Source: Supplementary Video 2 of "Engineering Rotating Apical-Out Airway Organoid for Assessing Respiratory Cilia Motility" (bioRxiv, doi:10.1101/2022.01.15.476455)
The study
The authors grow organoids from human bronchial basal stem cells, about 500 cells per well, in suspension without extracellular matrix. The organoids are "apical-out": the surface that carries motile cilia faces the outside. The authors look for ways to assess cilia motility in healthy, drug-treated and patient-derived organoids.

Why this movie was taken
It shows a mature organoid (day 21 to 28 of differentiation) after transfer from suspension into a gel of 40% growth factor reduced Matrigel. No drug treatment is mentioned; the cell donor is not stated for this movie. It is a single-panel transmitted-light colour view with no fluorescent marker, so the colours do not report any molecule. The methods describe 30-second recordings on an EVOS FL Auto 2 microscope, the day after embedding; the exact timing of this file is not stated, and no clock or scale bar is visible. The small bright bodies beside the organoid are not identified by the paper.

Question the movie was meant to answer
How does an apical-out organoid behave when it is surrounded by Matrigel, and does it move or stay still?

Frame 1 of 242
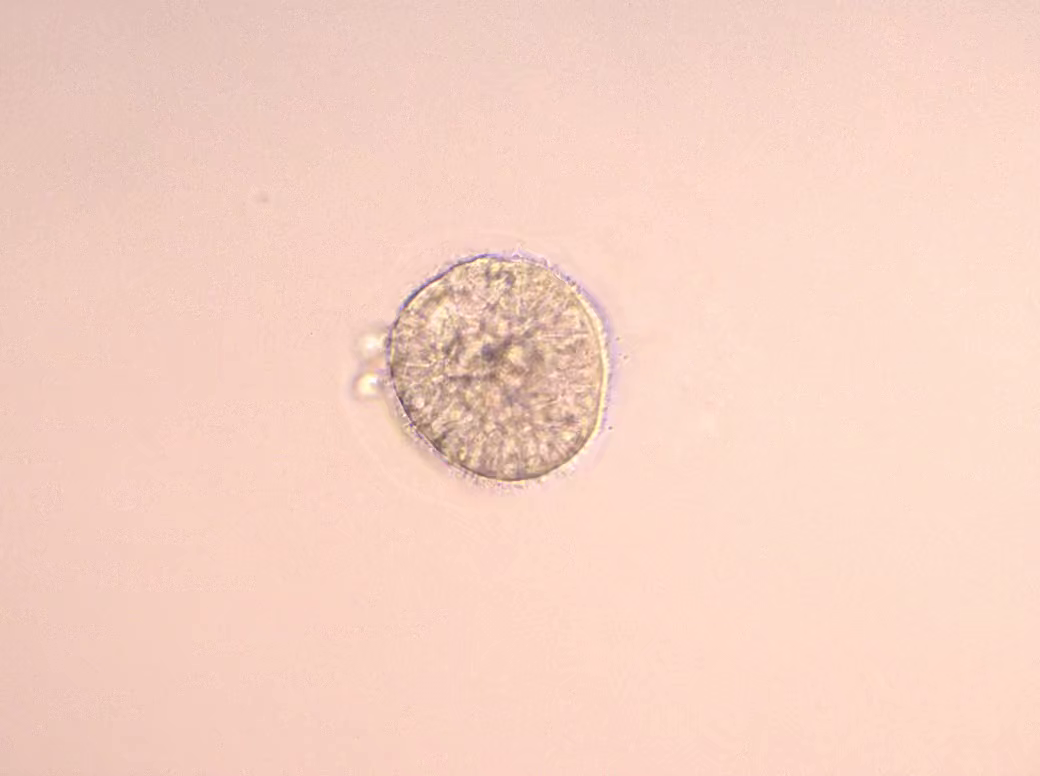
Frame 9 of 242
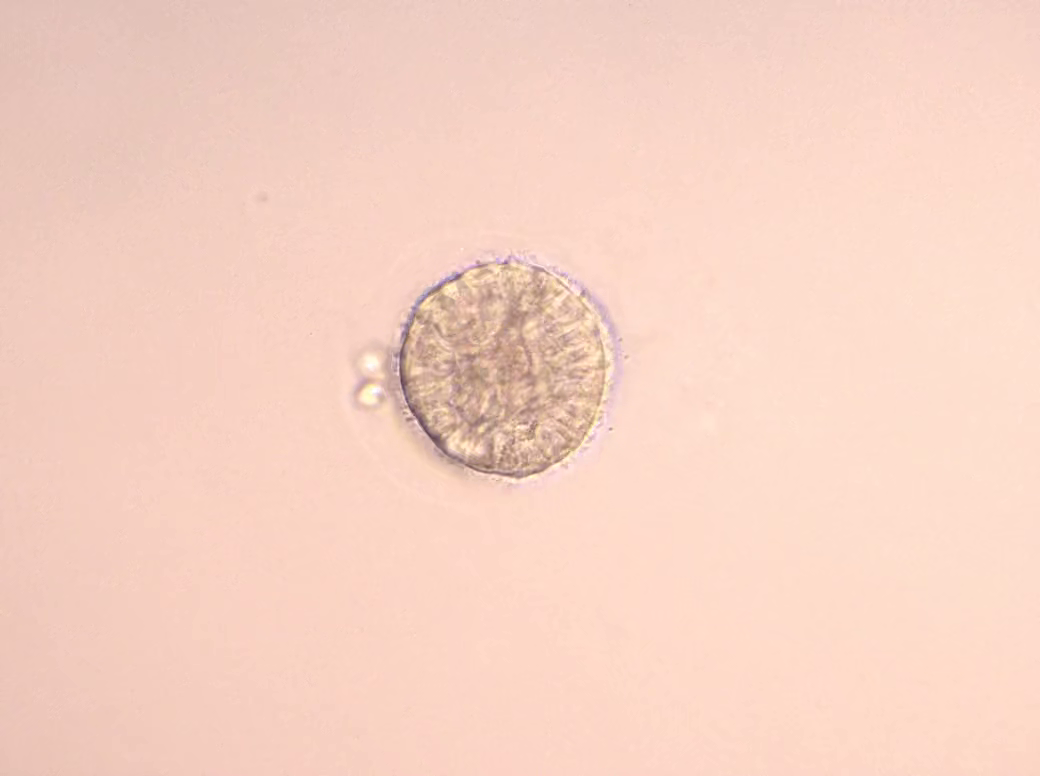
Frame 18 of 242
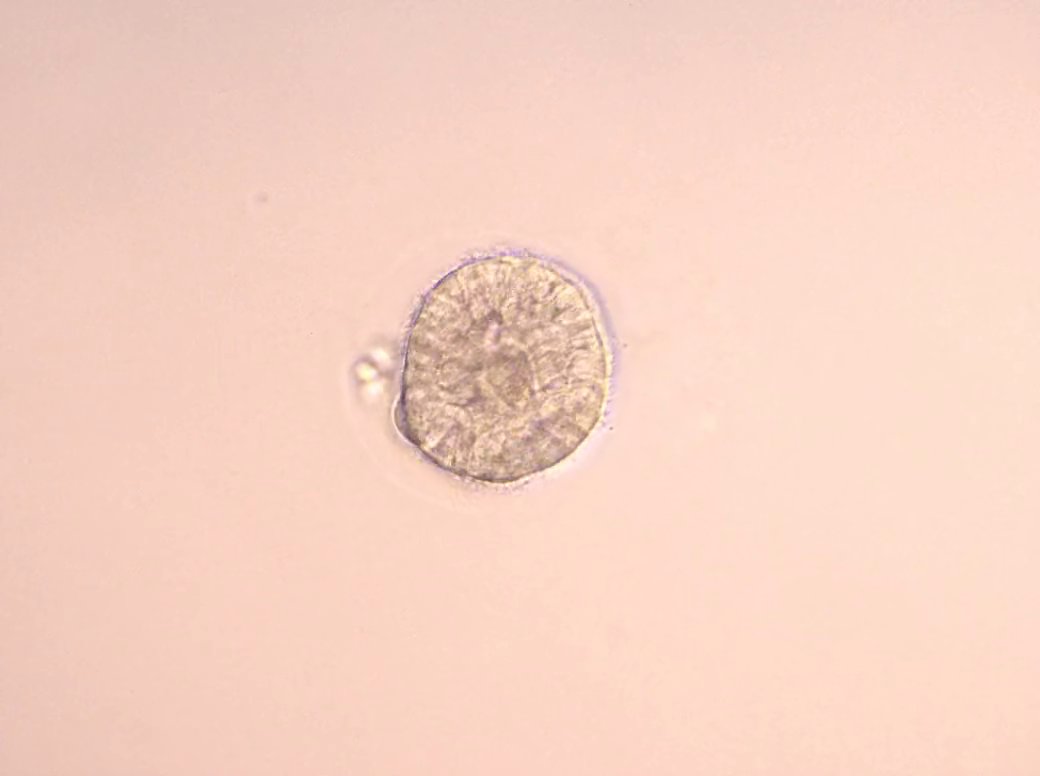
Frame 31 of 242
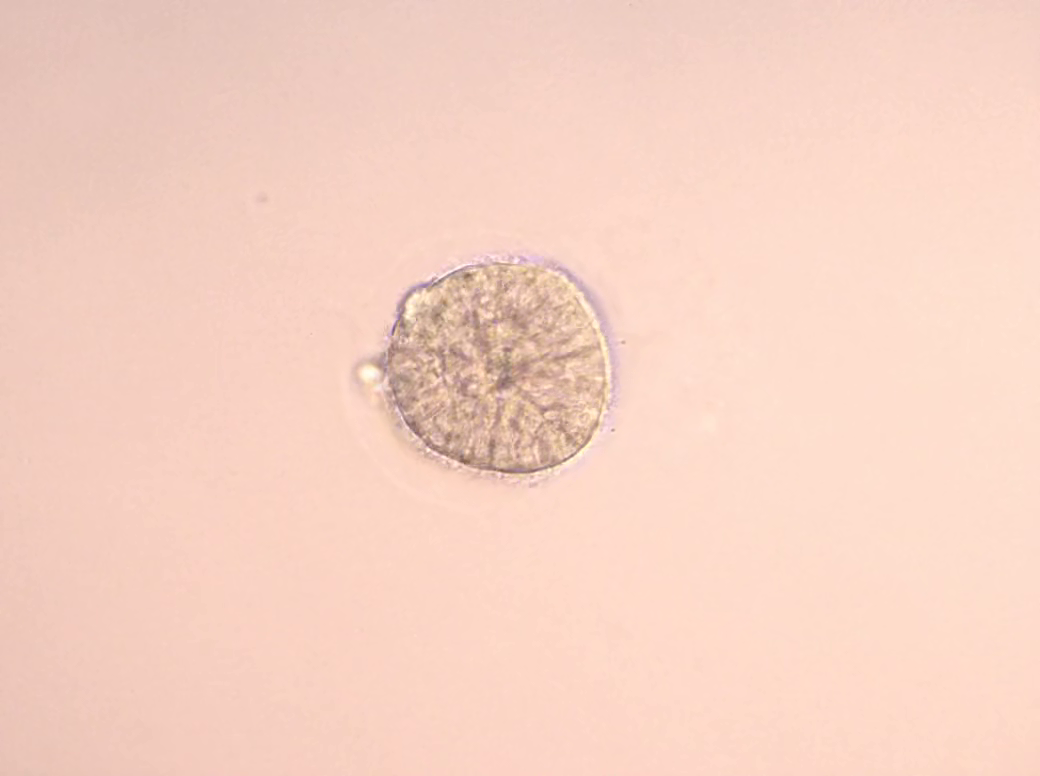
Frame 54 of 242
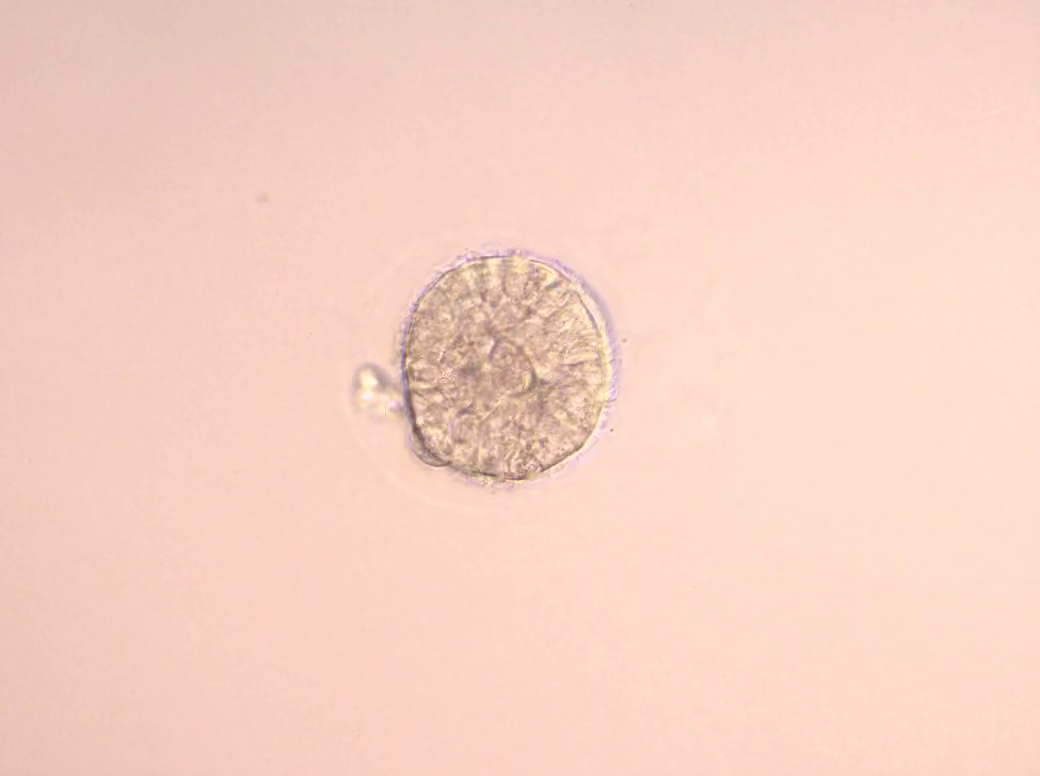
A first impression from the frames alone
The motion may be mainly a roll about an axis lying close to the image plane, with one fold crossing a whole face each lap. Seen: the cleft sits at the upper rim (frames 42, 83, 121), a dark focus lies near or just past the centre about a quarter lap later (14, 90, 129, 162, 193, 221), and a notch shows on the lower rim about half a lap after the cleft (62, 97, 138, 200, 228). The three positions lie roughly on one straight chord across the organoid. Meanwhile the bulge on the side flank moves from lower to upper rim. The bulge's entry and exit points, and the cleft and notch, are each roughly mirrored about a similar near-horizontal line. Inference: a single fold travels down one face while the bulge travels up near the opposite rim or face. The notes treated the notch as a second dent and assigned the dark mark to the core. One rolling fold would explain all three, and would make 'clockwise in place' mostly a projection of out-of-plane tumbling. The identity of the dark mark at each step is not proven.

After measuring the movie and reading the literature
One organoid mostly rolls, rather than spinning flat
In this one movie the ciliated airway organoid turns mainly like a ball rolling about an axis lying close to the picture plane, so that what is probably a single fold shows up as a rim cleft, then a dark mark near the centre, then a notch on the opposite rim in every turn.

Cilia on the outside of this airway organoid push against the gel and keep it turning in place. The question is whether it spins flat, as the paper draws it, or rolls about an axis near the picture plane. One organoid was available, with one focal plane and no second view; the axis was not refitted lap by lap or on the faster last third, and no calls remain to do so.

The landmarks are real. Over seven turns, a cleft at the upper rim is followed by a dark mark right of centre and a notch at the lower rim. Aligned by phase they form one dark streak across the face, present in 7 of 7 measurable laps and absent at shifted phases, although the path was traced on those same laps. Meanwhile a bulge climbs only the left flank and never circles the rim.

Flat spin does not fit. It would carry rim features 12-13 degrees per frame; most move 2-4. With the speed set by the lap, the texture puts the axis about 70 degrees from the line of sight; the bulge gives 61, and bulge plus dark mark 76, along the same line. The in-plane share is 24-40% of the lap here, against about 69-91% in 5 of 5 moving panels from four other organoids. The roll therefore belongs to this organoid and is not shown to be general.

Some results pull the other way. With speed left free, texture alone fits equally well at 50 degrees and half the lap speed, and lower tilts at greater assumed depth. The right flank moves less than a tilted spin predicts. The dark mark alone prefers a pure roll, and it briefly becomes an arc and disc that could be a lumen edge. So the tilt is best quoted as 60-80 degrees, and the single fold as likely, not proven. The first reader's view of the clockwise motion also needs correction: it is a genuine minor part of a tilted spin, not merely a projection.

The paper reports the rotation but treats it as planar, dividing tracked distance by in-plane distance from the centre. For an organoid like this one, that measure should depend on viewing angle as well as on cilia; this is inference, since no plotted value is identified with this movie. Rotation of a ball about an arbitrary axis is ordinary, so the interest is practical. Why the axis points this way is untested. A fast z-stack, or axis fits on many embedded organoids, would settle it.

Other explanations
1. Flat clockwise spin: 0.02. Predicts 12-13 deg per frame round the rim; observed mostly 2-4, in-plane correlation 0.08 at lag 2, bulge rms 49 px.
2. Pure roll, axis exactly in the image plane: 0.07. Texture 0.123 against 0.164, bulge 18 against 8.8 px; for it: dark mark alone prefers 90 deg, and the right flank hardly moves.
3. Intermediate tilt (40-55 deg): 0.08. For: free-speed texture fit. Against: needs half the lap speed; bulge rms 10.1 and joint 17.9 px at 50 deg.
4. Same roll, but the mid-face mark is a lumen edge or inner crease and cleft and notch are separate: 0.25 (overlaps with the main explanation). For: arc and disc, texture fits a plane at 0.15-0.2 R rather than the outer shell. Against: unbroken streak.
5. Shape change without rotation, or looped frames: below 0.01 each. Repeats are single frames, lap length drifts, debris hardly recurs with the lap (0.12).

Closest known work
Nearest opened: the source preprint 10.1101/2022.01.15.476455: same organoid and rotation; left as new is only the axis direction and the identity of the three landmarks in this one movie. No other paper was opened. From abstracts only: PMC10811512 (anthrobots) and PMC12467051 / PMC11888266 (AggreBots), cilia-driven human airway spheroids with varied free movement; PMC5364668, cilia-outside nasal spheroids for ciliary dyskinesia. Whether their full texts measure spin axes is unknown.

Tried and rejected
Pairwise block matching was unreliable (median correlation 0.50); replaced by averaged correlation surfaces. The free-speed fit gave tilts of 30-80 deg depending on assumed depth; speed was then fixed by the lap. A plane at z=0 cannot give the roll azimuth uniquely. A check gave no output; a check stopped after printing lap lengths. Debris turning with the organoid: recurrence only 0.12, not claimed. Two long-lag in-plane values disagree with the lap (111 deg at half a lap in Video 4 control before, 61.5 after), at correlation 0.01, so read as noise. Comparing the plotted rad/s with lap times: time base unknown, not claimed.

